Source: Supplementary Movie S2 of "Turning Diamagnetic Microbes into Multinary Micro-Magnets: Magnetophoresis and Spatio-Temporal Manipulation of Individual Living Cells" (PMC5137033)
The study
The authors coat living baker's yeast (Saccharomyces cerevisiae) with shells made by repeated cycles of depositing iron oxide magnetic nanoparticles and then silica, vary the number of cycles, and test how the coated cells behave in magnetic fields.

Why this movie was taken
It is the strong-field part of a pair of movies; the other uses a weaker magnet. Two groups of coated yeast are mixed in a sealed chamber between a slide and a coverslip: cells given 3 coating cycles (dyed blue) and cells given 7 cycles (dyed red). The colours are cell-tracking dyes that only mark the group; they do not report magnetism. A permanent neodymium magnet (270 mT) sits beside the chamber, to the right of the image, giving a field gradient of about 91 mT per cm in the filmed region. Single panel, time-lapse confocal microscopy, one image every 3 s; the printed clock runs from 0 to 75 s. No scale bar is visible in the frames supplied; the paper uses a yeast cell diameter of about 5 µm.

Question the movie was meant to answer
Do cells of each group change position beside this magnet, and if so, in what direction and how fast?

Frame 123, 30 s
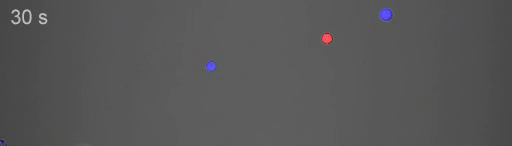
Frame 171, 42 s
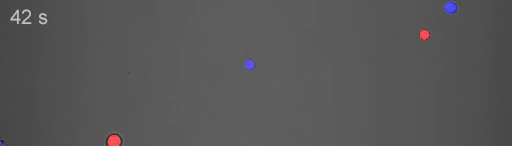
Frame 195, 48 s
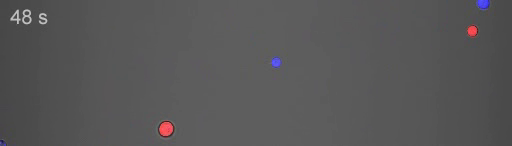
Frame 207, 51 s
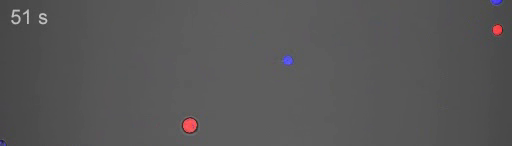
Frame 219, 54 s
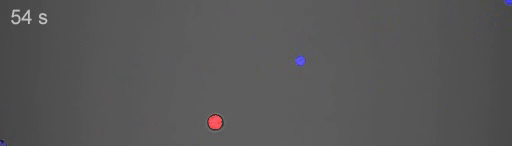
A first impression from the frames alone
A cell apparently held at one spot for about 9 s then departs too fast and slows to a steady speed. Seen: an undyed rim stays at nearly one position along the pull from 30 to 39 s, showing slightly more of itself with time. At 42 s it is gone and the larger 7-cycle cell lies about 13-14 µm (5 µm-cell scale) magnetward. If this is the same body, its speed along the pull falls from at least 4.5 to about 4.0, then to 3.5-3.6 µm/s. Its sideways steps also shrink, about 3, 2.4, 1.5, 1.5 and 0 µm per interval, ending near the other cells' rate. Established: at this scale inertia dies in microseconds, so a decay over about 10 s needs a force or drag that changes with position. Inference: repulsion from a magnetised body left outside the view, settling toward the glass where drag rises, or local flow from a disturbed clump. The notes mention possible release and the early sideways slip, but not the shared decay of both components.

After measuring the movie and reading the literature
Magnetised yeast neighbours may push each other sideways
One magnet-coated yeast cell, seen just as a motionless half-hidden body vanished from the picture's edge, moved off sideways and settled into the usual drift within about 12 to 15 seconds, most simply explained by repulsion from a moving neighbour outside the picture, which was not seen directly.

Coated yeast pulled by a magnet should drift at a steady speed. The first reader saw one cell apparently held for 9 s, leave too fast and slow down, and suggested a body left behind was repelling it.

What counts against this comes first. The slowing toward the magnet rests on one visible step, and similar single steps occur in other cells. The stalled rim and the red cell are not proven to be the same: the rim is out of focus, like the off-focus blue cell in 3 of 3 comparisons, whereas the red cell is sharp in 12 of 12 images.

What is seen: a rim stays at x = 81-83 px from 27 to 39 s and is gone at 42 s. The red cell then lies 31 px ahead, moving sideways 7.5, 5.3, 3.6 and 3.1 px per step, settling near 2. This sideways excess, 9.8 px, is matched in 0 of 66 windows of 4 other cells; the two nearest are both close encounters.

One encounter is fully visible. At 0 s the first red cell and a blue cell sit side by side, 9 µm apart. Their sideways gap grows from 21 to 31 px in 6 s, then levels off, the largest change in 44 pair windows. If this is magnetic repulsion, it is about 15 times stronger than average speed and gradient imply, an unexplained excess.

I tested three arrangements. A partner left behind misses by 9 px even when made very strong: the cell runs out of its reach. A passing red cell freeing a stuck one misses by 16 px. Release of the red cell beside a partner that also drifts on misses by 3.2 px, at the same strength as the visible pair, and reproduces both the fast departure and the sideways decay. The grid was coarse and chosen afterwards, and the partner lies outside the frame. A second unfocused rim that enters at 63 s traces back to the release site, but is about 15 px away in each direction from the modelled partner.

Movie S1 gives a mixed answer: a red cell slows, rebounds and swerves at a stuck cell, but contact alone fits that better than strong dipoles, which would capture it.

The paper states constant velocity and draws the path as a straight line. It shows cells attracting into lines, not repelling while drifting. Side-by-side repulsion in a gradient is known for nanorods. What remains is one visible pair and one event with a hidden partner, suggesting that neighbours within about 10 µm disturb single-cell paths; cause, height and partner are untested.

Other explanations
1. SAME CELL REPELLED BY A BODY LEFT BEHIND (first reader): below 0.1. A fixed partner misses by at least 9.0 px rms, even with K = 30: the cell runs out of reach and axis-aligned dipoles attract. With K = 1 the push is 9 to 100 times too weak; with K = 15 it is large enough at 42 s but still about 4 and 7 times too weak at 45 and 48 s.

2. TWO DIFFERENT BODIES; RED CELL FREES A STUCK ONE WHILE PASSING: about 0.25. For: rim focus matches off-focus cells and not the red cell; second rim resembles it and traces back to it. Against: tested version fits poorly, rms 15.9 px (coarse grid); needs the red cell hidden at 39 s almost exactly at the rim.

3. FLOW OR HEIGHT-DEPENDENT DRIFT: about 0.15. Not testable without z. Other cells show no matching change at 42-57 s. It could combine with release from glass.

4. RISING DRAG NEAR GLASS ALONE: about 0.05. Would scale both directions; pull-ward changes 13%, sideways several-fold. Ring stays sharp at 12 of 12 times.

5. CONTACT ONLY: about 0.05. In S1 contact-only fits better than dipoles, which predict capture at moment ratio 0.35 or more, but it misses the 25 px rebound. This S1 result speaks against strong dipoles for that stuck, weak-field cell.

6. ARTEFACT: below 0.05. Corner cell stationary; clean 3 s steps.

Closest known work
PMC4448895 (opened), the nearest: nickel nanorods in a field gradient repel side by side, and a rod passing a pinned one reverses its transverse velocity without inertia. Same: magnetised bodies, gradient pull, position-dependent sideways force. Differs: rods, pinned partner, capture. Left as new: only that living coated yeast may do this while both drift.

PMC5137033 (source, opened): same cells; chain formation by attraction.

PMC9719552 (opened): magnetic beads hop about 6 µm in height, seen as defocus; driven by a switched substrate.

PMC11020374, PMC13081117 (abstracts only): oblique drift of bead chains; surface-dependent magnetic mobility.

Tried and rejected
Drift, repeated frames, clipping of the 42 s position: not the cause. Pull-ward decay as a separate finding: one step only. Left-behind repulsion: rejected. My first account, leaning toward the second rim as the stalled body: weakened, its model misses by 15.9 px. An earlier small grid with a weaker dipole fitted poorly. Searches (titles and abstracts only) found no paper on pair repulsion or release of magnetised yeast. Cannot be run: z position, wider field, field off, uncoated pairs.

